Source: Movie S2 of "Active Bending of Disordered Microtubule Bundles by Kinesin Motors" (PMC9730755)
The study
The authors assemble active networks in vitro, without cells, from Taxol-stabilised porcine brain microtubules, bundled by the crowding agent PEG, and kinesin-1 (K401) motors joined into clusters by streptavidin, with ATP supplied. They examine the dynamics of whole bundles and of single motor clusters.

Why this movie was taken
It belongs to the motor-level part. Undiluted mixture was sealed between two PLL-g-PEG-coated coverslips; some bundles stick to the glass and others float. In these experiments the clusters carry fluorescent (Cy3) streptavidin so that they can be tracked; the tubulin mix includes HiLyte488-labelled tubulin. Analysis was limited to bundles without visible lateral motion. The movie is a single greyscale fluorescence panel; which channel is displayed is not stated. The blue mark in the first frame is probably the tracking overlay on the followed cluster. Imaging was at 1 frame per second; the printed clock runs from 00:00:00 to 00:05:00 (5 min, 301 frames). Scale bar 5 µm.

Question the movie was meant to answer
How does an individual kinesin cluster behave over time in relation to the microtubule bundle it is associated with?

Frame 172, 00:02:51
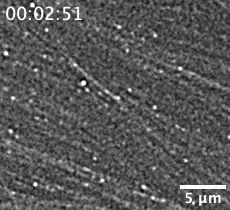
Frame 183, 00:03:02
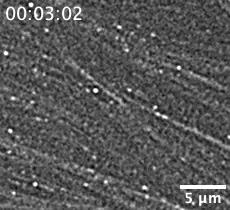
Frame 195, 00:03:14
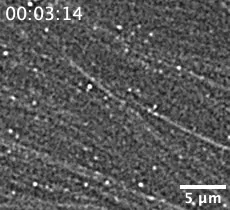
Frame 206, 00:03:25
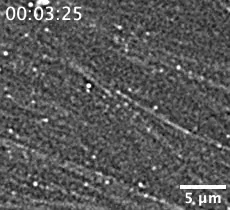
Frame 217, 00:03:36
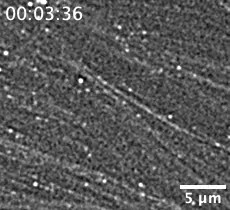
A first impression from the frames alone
Two bright spots stay at the leading tip throughout the filament's long run, so tip-bound clusters may be pulling it plus end first. Seen: a pair of spots close to the leading end keeps similar spacing over more than 10 µm of one-way travel. Established: active kinesin on this filament should walk to its plus end, and clusters parked at plus ends can pull filaments along parallel neighbours. Inference: if the tip were a minus end, as the notes infer, active clusters should drift rearward along the filament. Their fixed place fits motors parked at a leading plus end that tow it, which would also explain persistent direction and tip steering around the curve. Inactive clusters, or bright tubulin, at a minus end would look the same.

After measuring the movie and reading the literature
Two fixed bright spots ride a sliding microtubule
In one event, two bright spots, probably kinesin clusters, keep a fixed 0.85 µm spacing while travelling about 19 µm, and for at least the middle 50 seconds sit at the front of a sliding microtubule or thin bundle; the movie cannot show that they pull it or that its plus end leads.

What cannot be tested comes first: no polarity mark, no stated channel, no bleaching. Whether these spots pull the filament, and which end leads, is therefore open. This is one event in one movie.

The fixed pair is real. In the straightened kymograph two bright spots travel together from lower right to upper left. Over frames 165-262, fitted in 96 of 98 frames, they move about 19 µm at 0.21 µm/s. They stay 0.846 ± 0.074 µm apart without measurable drift and pause together (r = 0.83). Frames 263-284 could not be measured.

"Leading tip throughout" is only partly supported. A line appears in the pair's wake in 17 of 17 position bins, +37 ± 4 grey levels against +10 ± 2 for a sham. The effect is strong after about frame 206 and weak before. In frames 166-206 no front is resolved: contrast ahead and behind are similar, and a fainter line lies ahead. An early pooled test was inconclusive, and filament speckle did not separate the moving filament from the static bundle.

The spots are almost certainly carried. Clusters in the paper run 0.68 µm on average (Fig. 4A), and two independent walkers would not hold one gap for 19 µm. But the trailing spot sits 0.85 µm behind the lead and never closes up, so at least it is immobile on the filament. A fixed place then says nothing about plus-end parking. Immobile clusters carried by ordinary antiparallel sliding, clusters gripping this filament while walking on a neighbour, or bright tubulin would look the same. A third spot that shifts rearward would favour a trailing plus end, but it may be two spots.

It does not generalise. Among movers over 2.5 µm, line lay mainly behind in 11 of 40 and mainly ahead in 8 of 40 here, and 5 against 5 of 34 in S1; S3 had none. Of 9 aligned pair hits, 4 had more line behind, 3 ahead, 2 neither (two hits are this same pair). A second pair, 0.79 µm apart, may lead a short line.

The paper reports none of this. Nearest is kinesin-4, whose plus-end segments slide along other microtubules (PMC9835929); kinesin-14 clusters dwell at ends and move microtubules (PMC6037785). Kinesin-1 is expected to slide filaments minus end first (PMC4739764).

Verdict: a real co-moving pair on a sliding filament, ordinary as far as the evidence goes. Plus-end towing is not excluded, at about 10%.

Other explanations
1) Plus-end clusters tow the filament along a parallel neighbour (first reader), about 0.1. For: lead spot within about 0.5 µm of the front in the aligned profile; kinesin-4 plus-end segments do slide along other microtubules. Against: the trailing spot is not at the end; kinesin-1 is said to retain only a small degree of end binding; no front bias among other movers. Polarity untested.
2) Ordinary sliding between antiparallel filaments, minus end leading, immobile clusters aboard: the most conventional version of the best explanation, about half its weight. For: PMC4739764 describes kinesin-1 sliding as minus end first. A third spot shares velocity (r = 0.86, frames 239-262) and shifts rearward from about 21 to 33 px behind the lead, as a motor walking to a trailing plus end would; the automated tracker links it over frames 205-258. Against: the kymograph is ambiguous near frames 237-239, so it may be two spots.
3) Clusters held to the moving filament by inactive heads while other heads walk on a neighbour: tows at either polarity. Not excluded.
4) Bright tubulin patches or a seed, about 0.15. Not excluded; channel unstated.
5) Pair riding the middle of a longer faint filament, about 0.1. For: the early frames without a front. Against: the wake line after frame 206.
6) Two clusters walking independently in step: under 0.01.
7) Drift or display artefact: excluded; stationary spots stay put.

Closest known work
Nearest: PMC9835929 (opened, passages). Kinesin-4 forms plus-end segments that slide along other microtubules to their plus ends; kinesin-1 clusters are said mainly to slide filaments, with a small degree of end binding. Same: a motor-rich end on a sliding filament. Differs: motor and end are identified there. Left as new: only one unmarked example of a spot pair riding near the front in a kinesin-1 network.
PMC6037785 (opened, passages): streptavidin-quantum-dot kinesin-14 clusters dwell about 37 s at minus ends and transport microtubules along others. Differs: opposite-directed motor.
PMC6200392 (opened, passages): PRC1-Kif4A tags at plus ends ride on antiparallel sliding filaments and stall sliding when they meet. Differs: marked plus ends, different proteins.
PMC4739764 (opened, passages): kinesin-1 slides antiparallel microtubules minus end first; no net movement for parallel pairs in its model.
PMC11268426 (abstract in search only): kinesin-14 bundle sliding under depletion.

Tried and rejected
Ahead-versus-behind contrast on the unrefined path: inconclusive; no step in frames 183-206. Replaced by before-versus-after contrast on a path following the pair, with a sham.
Filament speckle as a motion reporter: about equal in tip and lab frames (0.26, 0.21), against 0.62 for the pair; ahead of the pair only the lab-frame peak appears.
Generalising to other moving spots and pairs: no front bias. This straight-line test is crude on curved paths and found the front only in the pair's later segment.
Third spot as polarity reporter: suggestive only.
First two-spot fit lost the pair in some frames; redone with path-constrained tracking. A check printed distances with 48 px per 5 µm; lengths here use 46 px.

